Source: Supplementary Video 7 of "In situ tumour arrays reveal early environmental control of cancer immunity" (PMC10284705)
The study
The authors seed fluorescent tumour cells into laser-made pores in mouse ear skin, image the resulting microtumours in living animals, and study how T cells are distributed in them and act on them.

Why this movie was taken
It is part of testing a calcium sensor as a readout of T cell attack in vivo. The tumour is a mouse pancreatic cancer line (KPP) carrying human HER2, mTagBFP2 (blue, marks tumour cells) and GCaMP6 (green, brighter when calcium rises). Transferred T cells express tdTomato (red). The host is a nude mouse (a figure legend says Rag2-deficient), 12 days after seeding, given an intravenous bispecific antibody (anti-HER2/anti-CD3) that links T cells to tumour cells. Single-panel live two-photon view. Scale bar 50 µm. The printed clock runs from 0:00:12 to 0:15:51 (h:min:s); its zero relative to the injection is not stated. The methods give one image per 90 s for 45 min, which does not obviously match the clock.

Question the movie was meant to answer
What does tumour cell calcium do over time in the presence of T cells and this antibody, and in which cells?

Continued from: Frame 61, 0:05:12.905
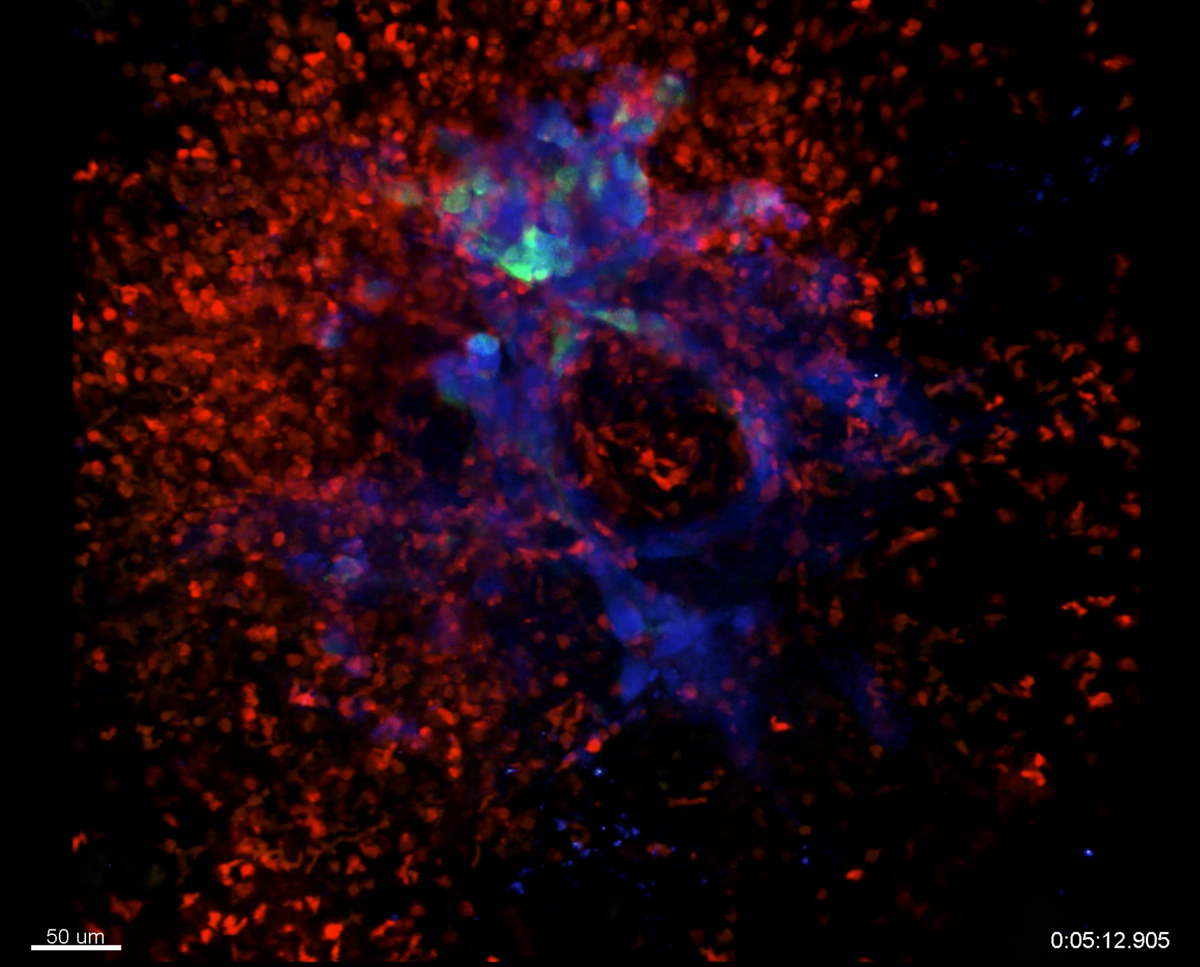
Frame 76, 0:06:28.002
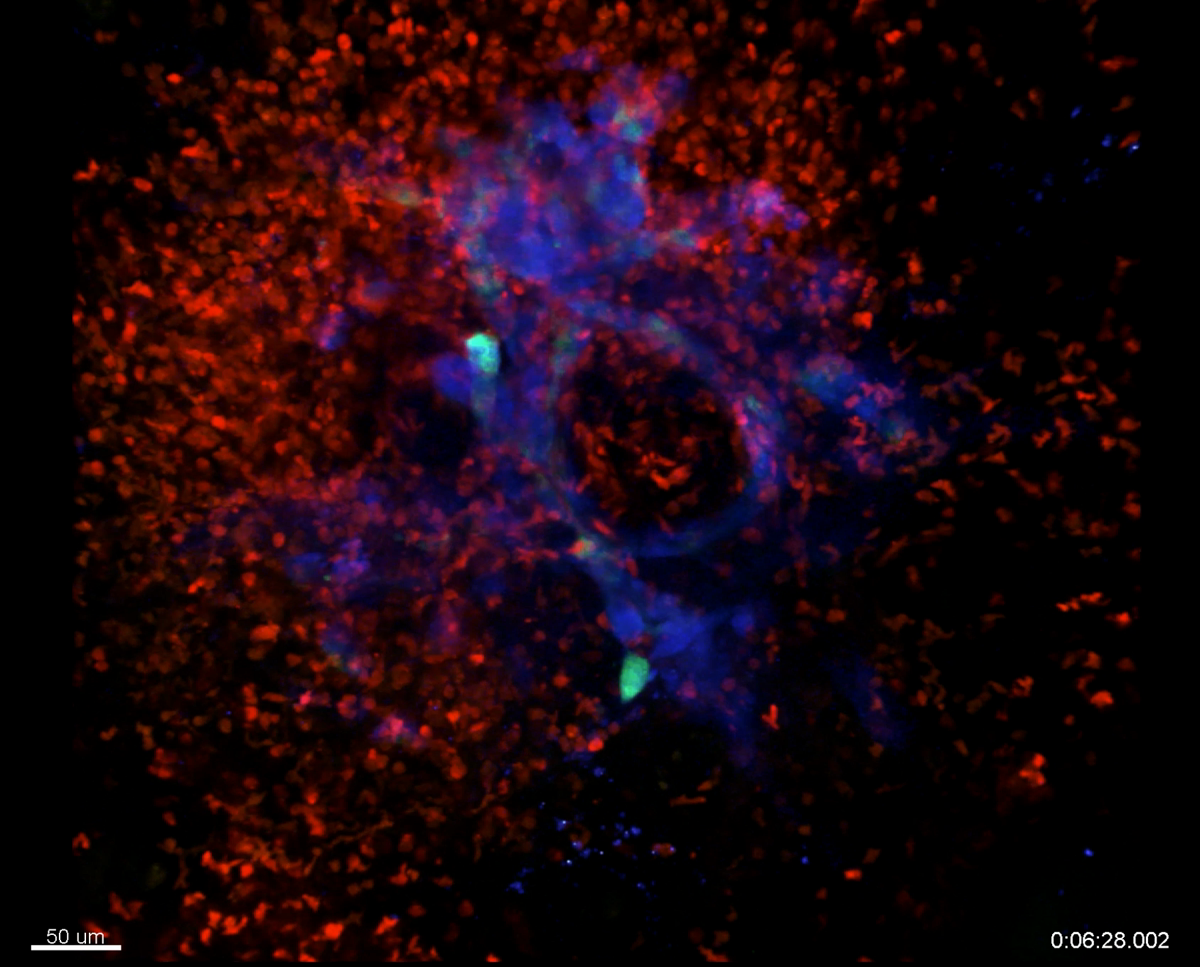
Calcium activity shifts from the main cluster to two separate cells: one that has fired and recovered before, and one firing for the first time here. The rounded cell beside the smaller hollow shows a staged rise. The cap at its outer end, weakly lit earlier, brightens first, then most of its body and, faintly, the tissue beneath. T cells lie along that outer end and not along its inner side, so calcium may enter at a T cell contact before spreading, though release from a local store would look similar.

Below the large hollow, the lower of two neighbouring teardrop-shaped cells fills with strong, even GCaMP6 signal, its outline intact. It is not the rim-bright teardrop cell that fired earlier, which lies just above it and stays quiet, so the rise does not simply cover adjacent cells.

Between these steps, the group at the cluster's lower edge switches off while the T cell-facing corner and opposite margin light, then both fade. The corner thus outlasts its neighbours, which weakens my suggested one-way relay from process to group. The strand and an outlying patch brighten weakly.

T cells shift locally, with none visibly arriving to explain either rise, so perforin and intrinsic oscillation both remain possible.

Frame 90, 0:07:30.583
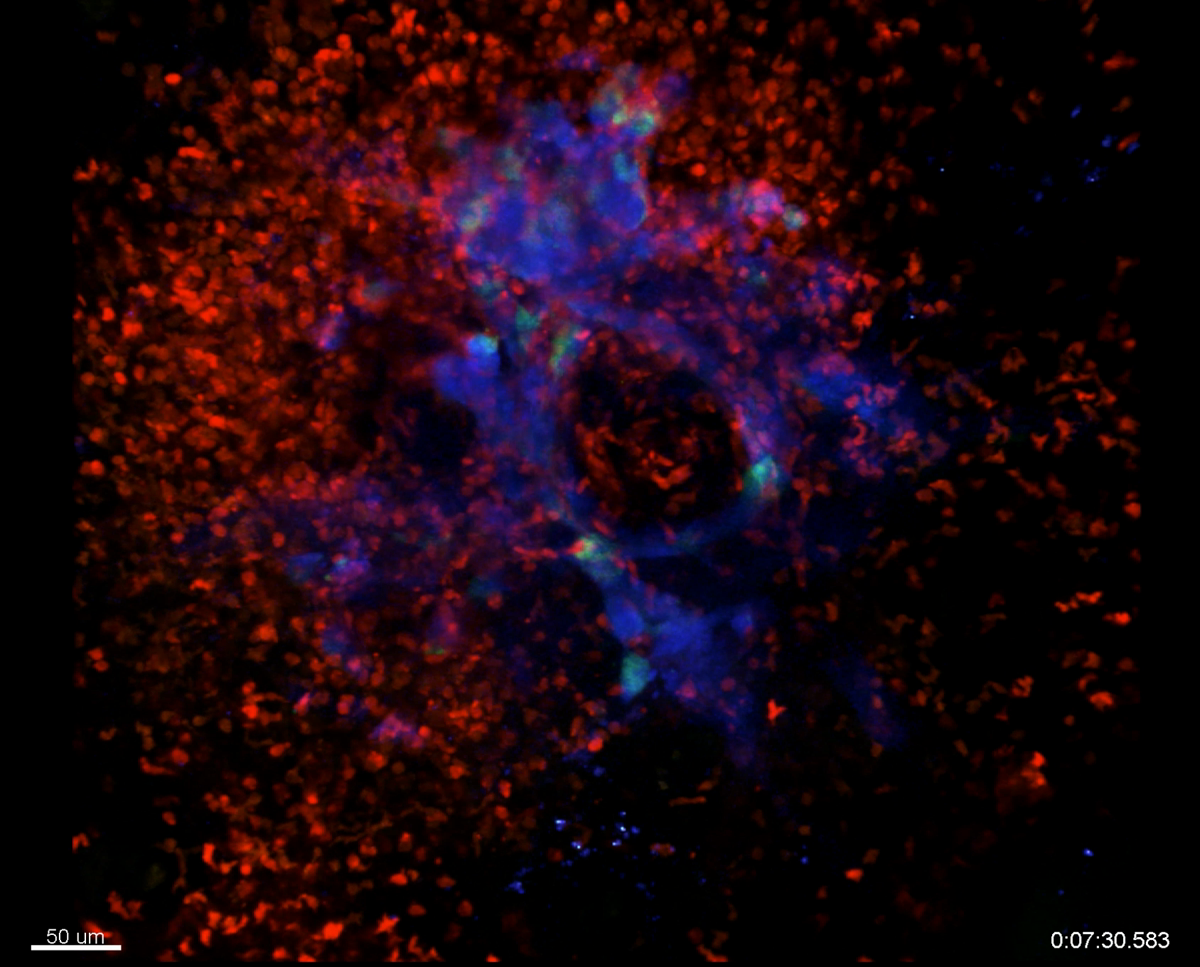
Calcium activity passes from the two strongest cells to small, scattered groups of tumour cells, consistent with local pulses. The rounded cell beside the smaller hollow clears most of its calcium after its fourth strong episode. It keeps its mTagBFP2 and position, with some GCaMP6 signal left at its outer end, so it has again survived the rise. The lower teardrop-shaped cell dims only partly, so its calcium is either still being cleared or rising again after an unseen dip.

Compact rises now appear in the strand between the hollows and on the large hollow's far side, while one already begun at the strand junction strengthens. Others appear in the cluster's outer lobe and T cell-facing side, while the outlying patch quiets. Separate sites firing together could reflect independent triggers; no travelling front is visible.

At the junction, a T cell overlaps the activated tumour cell, making a perforin hit plausible there. However, a T cell lay there before the rise, and depth may separate them, so contact alone does not establish the cause.

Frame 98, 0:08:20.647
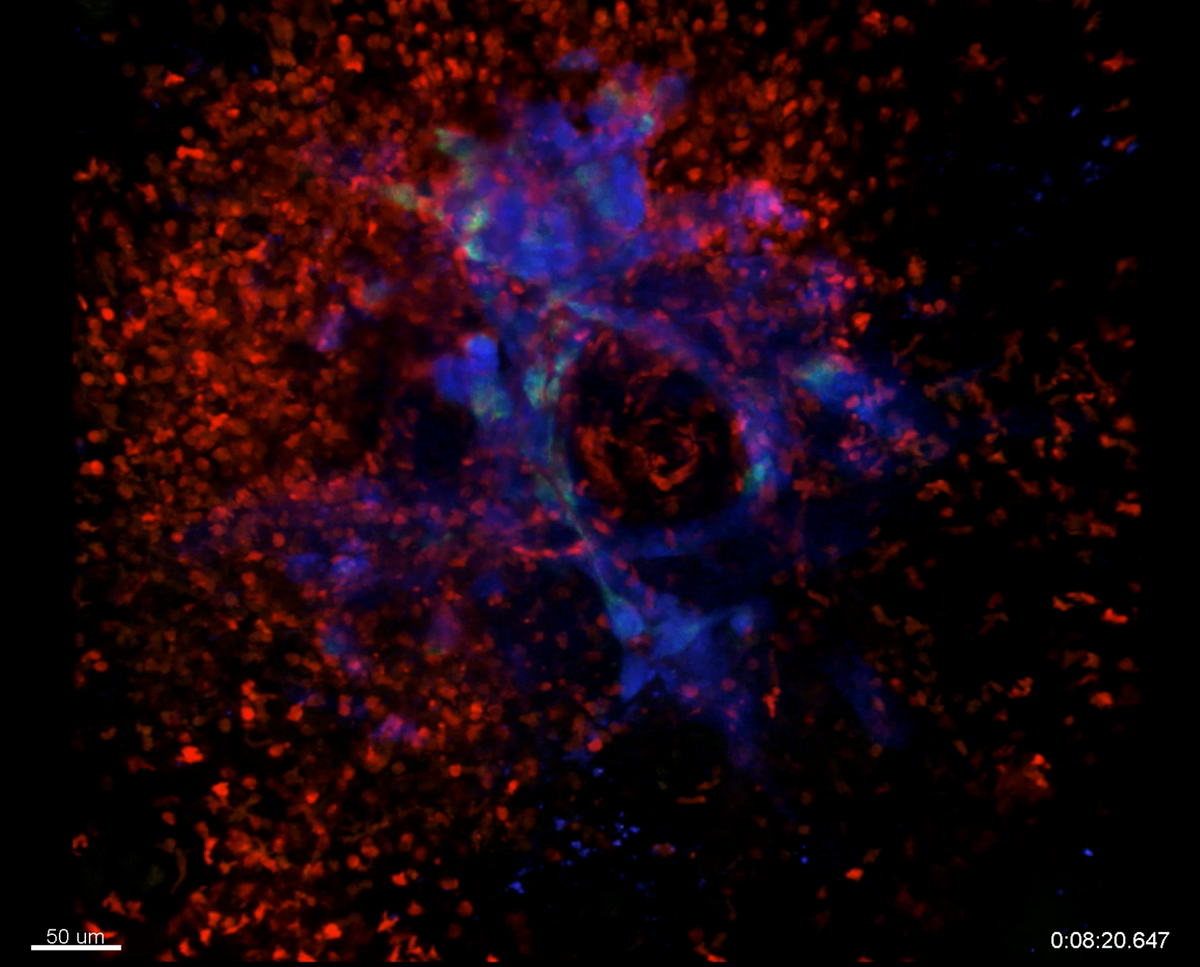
A cluster of adjoining tumour cells fires together and recovers, the strongest shared rise yet. Several cells along the cluster's lower edge brighten at once in GCaMP6, some rimmed around dimmer centres, with the strand above the large hollow and the upper, rim-bright teardrop cell below the strand junction. By the end all three sites have dimmed sharply but keep mTagBFP2, so even a strong calcium load need not mean lysis. Repeated firing at this edge hints at a locally excitable or coupled group, though clustered T cell hits would look similar.

Two cells fire intensely for a second time. The compact cell inside the cluster, whose early rise spanned several images, now rises and clears within a single image. The upper teardrop cell also repeats its earlier pulse, while its lower neighbour goes quiet. Both cells have therefore survived at least one strong calcium load.

Activity then moves to thin, process-like stretches running down the strand between the hollows towards that teardrop cell, the cluster's T cell-facing border and the outlying patch. Elongated tumour cells probably carry these signals, but no travelling front is resolved. T cells shift only locally, so perforin remains unproven.

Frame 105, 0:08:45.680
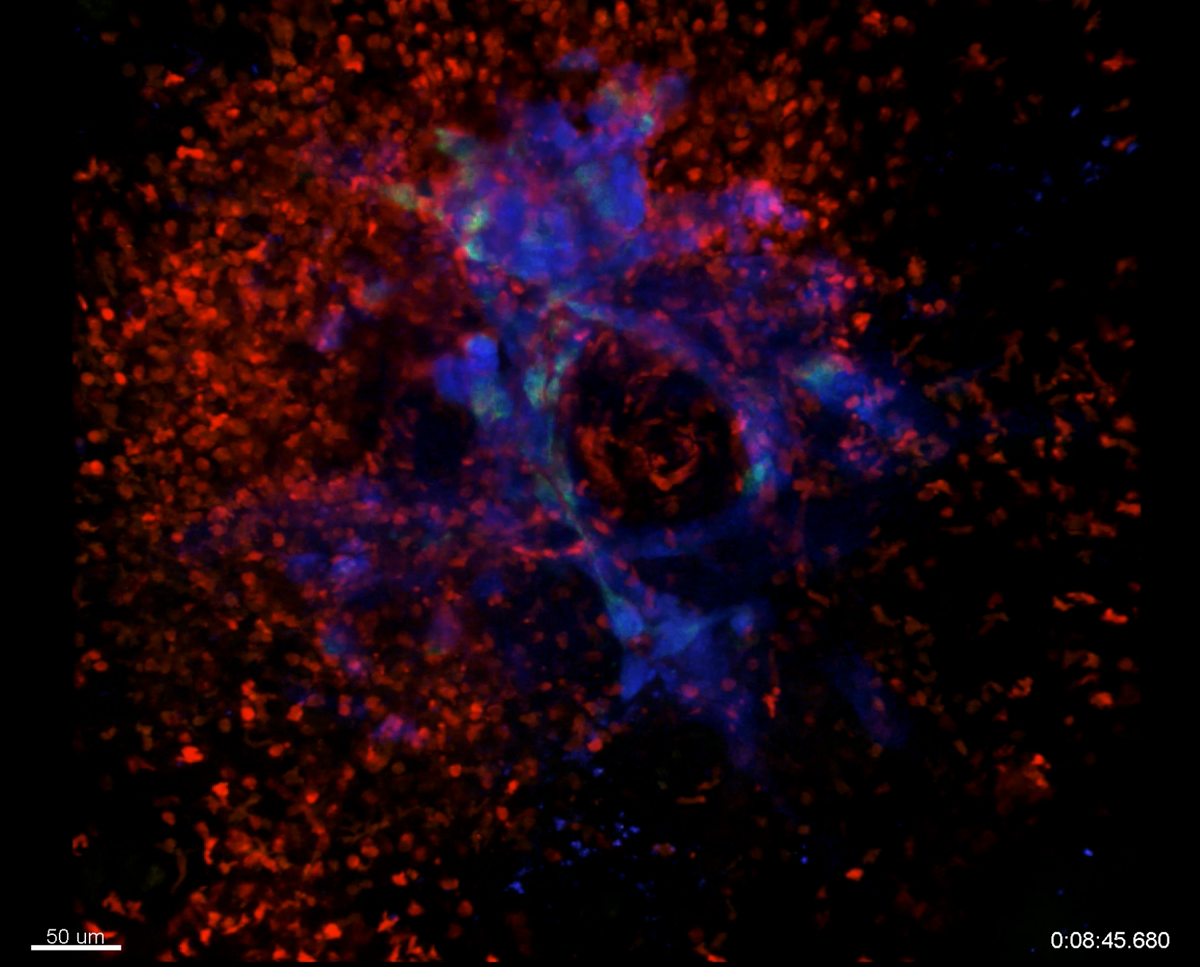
Neither the tumour cells nor the T cells visibly change over this interval. GCaMP6 stays raised in the same places: the cluster's T cell-facing border, the thin stretches of strand between the hollows and the outlying patch. The recovered lower edge and the teardrop-shaped cells stay low.

This should not be read as sustained calcium. Every cell and the background repeat unchanged while the clock advances, so this is one acquired image being held, as in earlier static stretches. T cell stillness alone would not show that, because most T cells here move less than a micrometre even between different images. The interval therefore adds no evidence on how long these rises last, or on whether perforin hits or intrinsic signalling trigger them.

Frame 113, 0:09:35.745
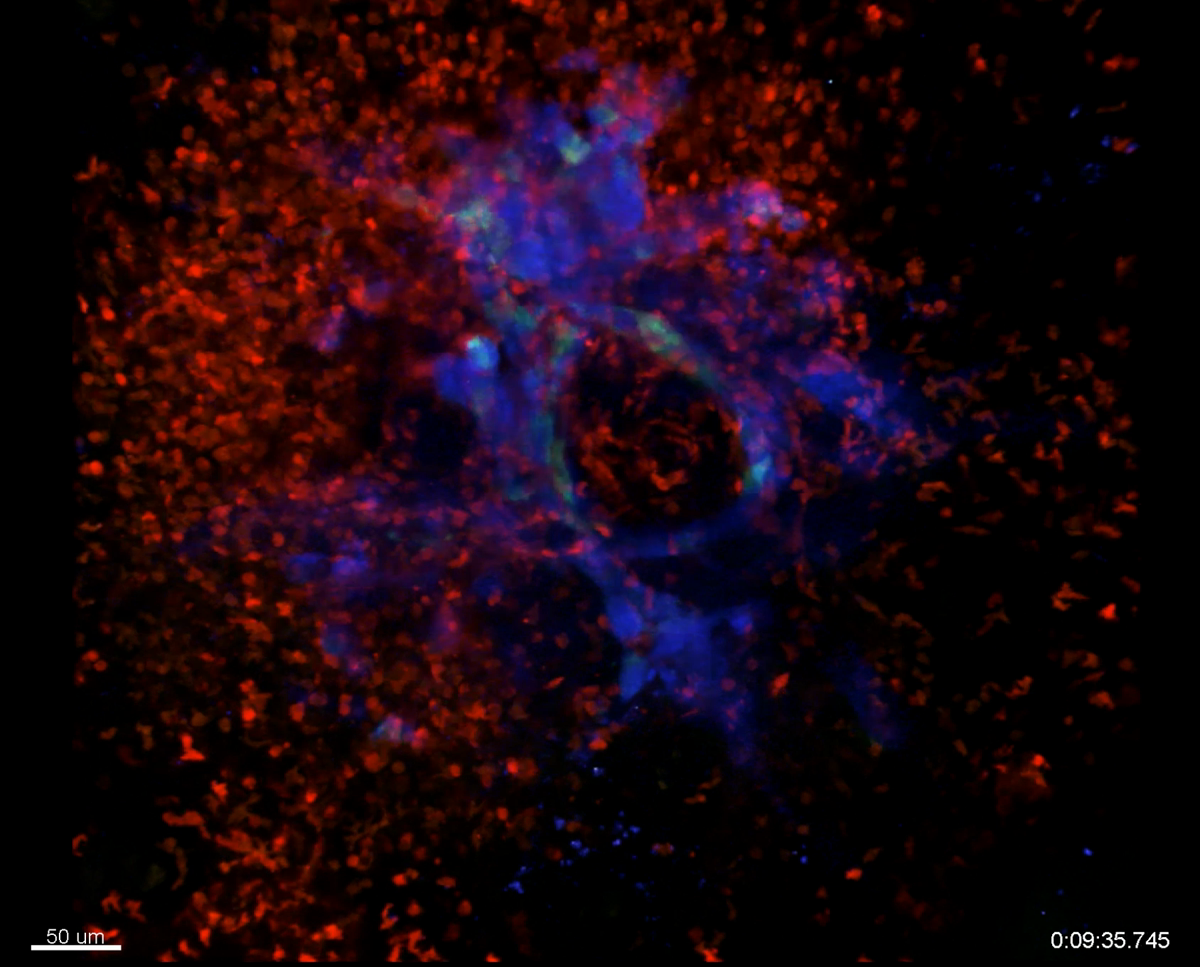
Tumour cells around the large hollow take turns firing, while the rounded cell beside the smaller hollow begins a fifth clear calcium episode. GCaMP6 first rises at the strand junction and the hollow's lower rim as the outlying patch falls quiet. The next step shifts activity to the upper rim, while the stretch between the hollows stays partly active. Two steps cannot distinguish passage around the rim from independent firing.

The rounded cell shows a small bright spot at its outer end and a weaker rise through its body in the same image. T cells still lie against that end, making repeated entry at a lasting contact plausible, though a local release site within the cell could do the same.

A small tumour cell embedded among T cells, which fired earlier, fires again and then loses its GCaMP6 signal, keeping mTagBFP2. Its crowded contacts make a survivable perforin hit plausible, but an elongated cell in the more sparsely infiltrated lower tumour follows the same on-off course. Firing is therefore not confined to T cell-dense tissue, and the trigger remains open.

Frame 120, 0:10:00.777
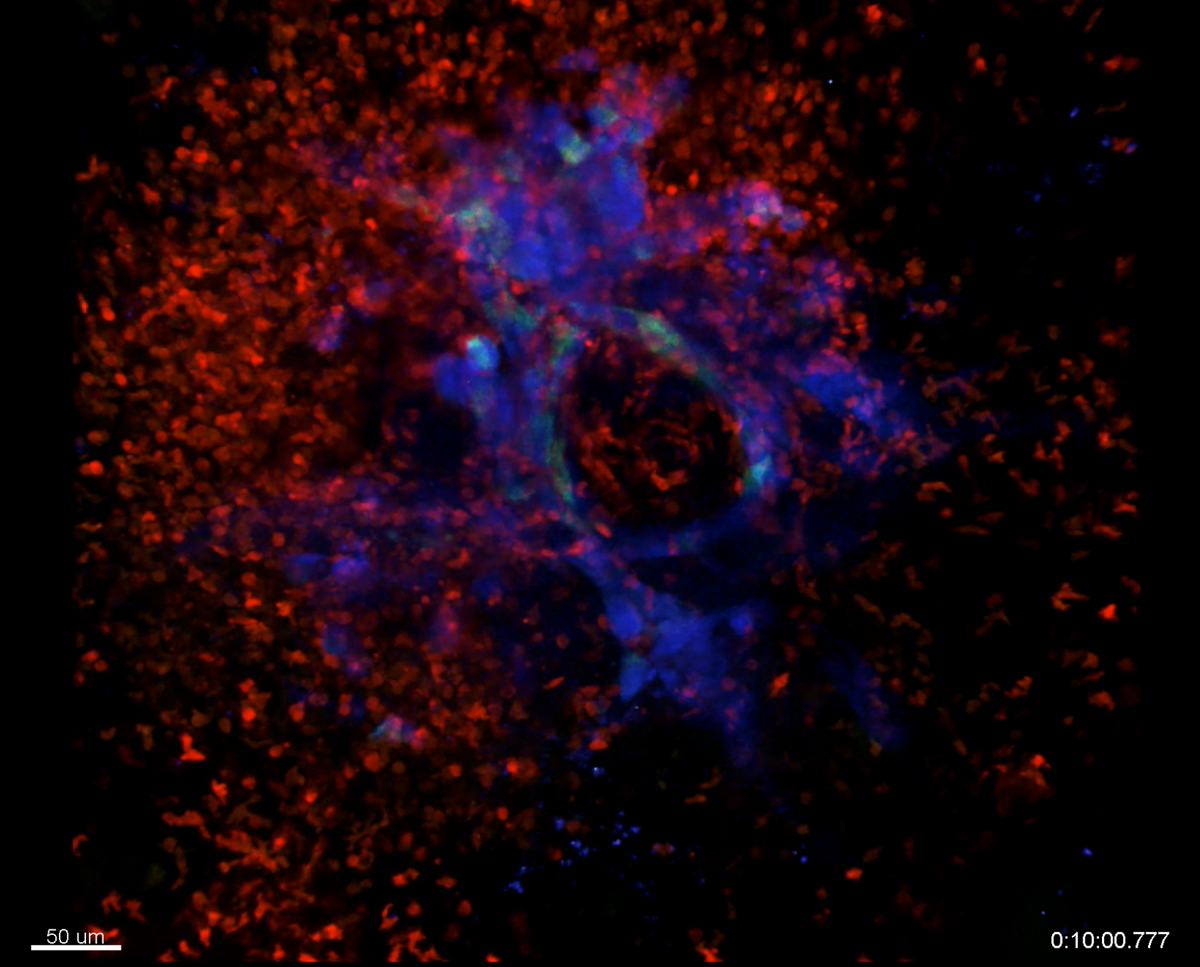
Neither population visibly changes here, so the tumour cells give no new evidence of firing or recovery. GCaMP6 stays raised in the same cells: the upper rim and far side of the large hollow, the stretch between the hollows, the cluster's T cell-facing corner and the rounded cell beside the smaller hollow, where a spot at the outer end is brightest. The T cells also hold the same positions and shapes, including the elongated ones within the large hollow and in the sparser flank.

As in the earlier static stretches, this is one acquired image held while the clock advances. The rounded cell's fifth rise therefore cannot be called sustained, and its pattern, a bright outer spot with a weaker signal through the body, still rests on a single time point. Whether the body brightens fully, as in the previous episode, or the calcium clears at this level remains to be seen.

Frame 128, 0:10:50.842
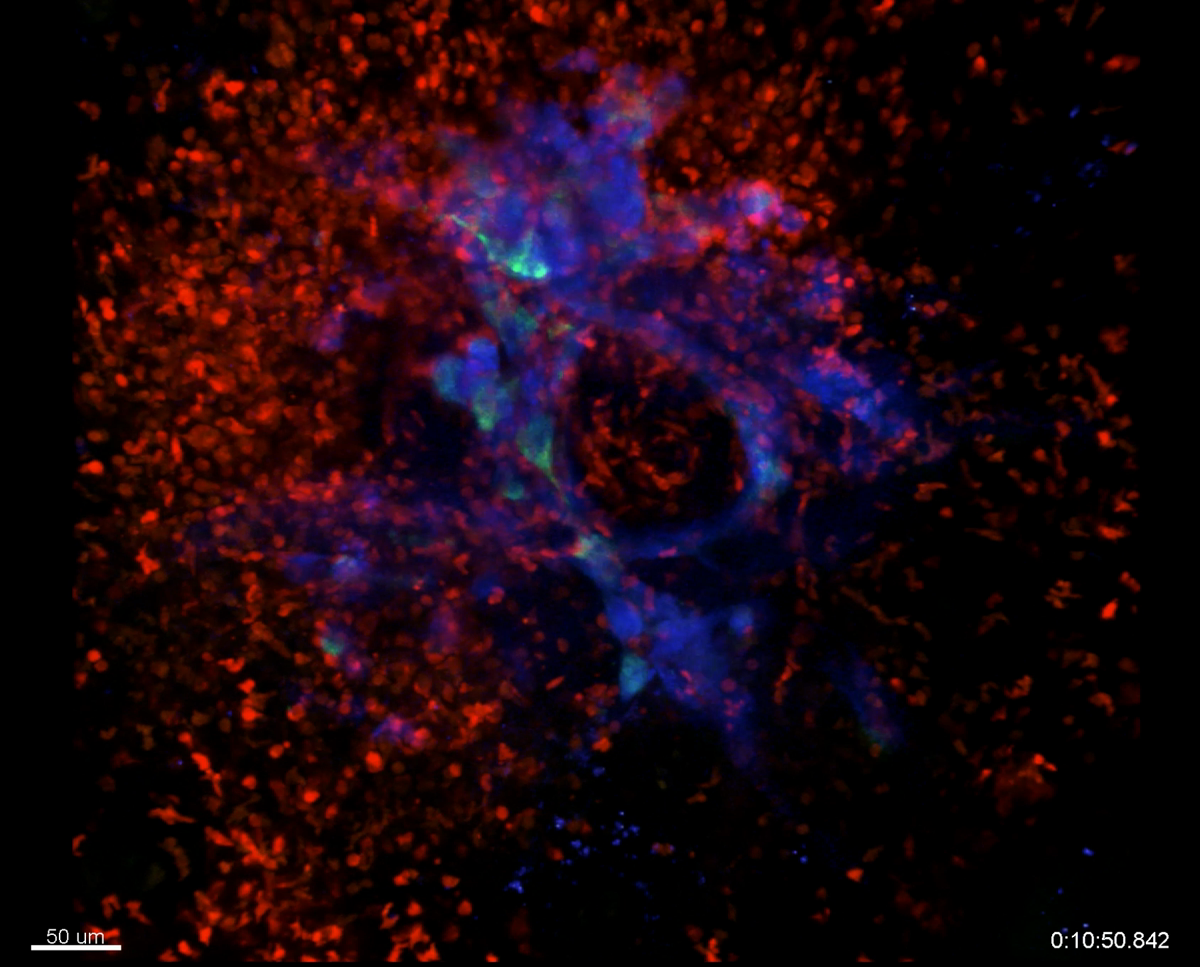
Calcium activity crosses the cluster's lower edge in the reverse of its earlier order: a compact group of tumour cells fires first, then a thin, beaded process running to the T cell-facing corner becomes GCaMP6-bright as most of the group dims. This further weakens my suggested process-to-group relay. The cells may signal both ways or share a trigger. The beading could be local calcium release or early membrane damage.

The rounded cell beside the smaller hollow clears its fifth rise over two images without its body ever filling strongly: first the body dims while a spot at the outer end lingers, then both fade. Adjoining cells and the strand between the hollows then rise, including a tapered cell with a fine tail, so transfer to neighbours is possible.

The upper rim falls quiet, while the strand junction, the lower teardrop cell and an isolated tumour cell among T cells fire. In the isolated cell the signal is strongest on the lower side, where T cells touch it, which suits entry at a contact. T cells shift locally, with no arrival matching these scattered rises, so perforin remains unproven.

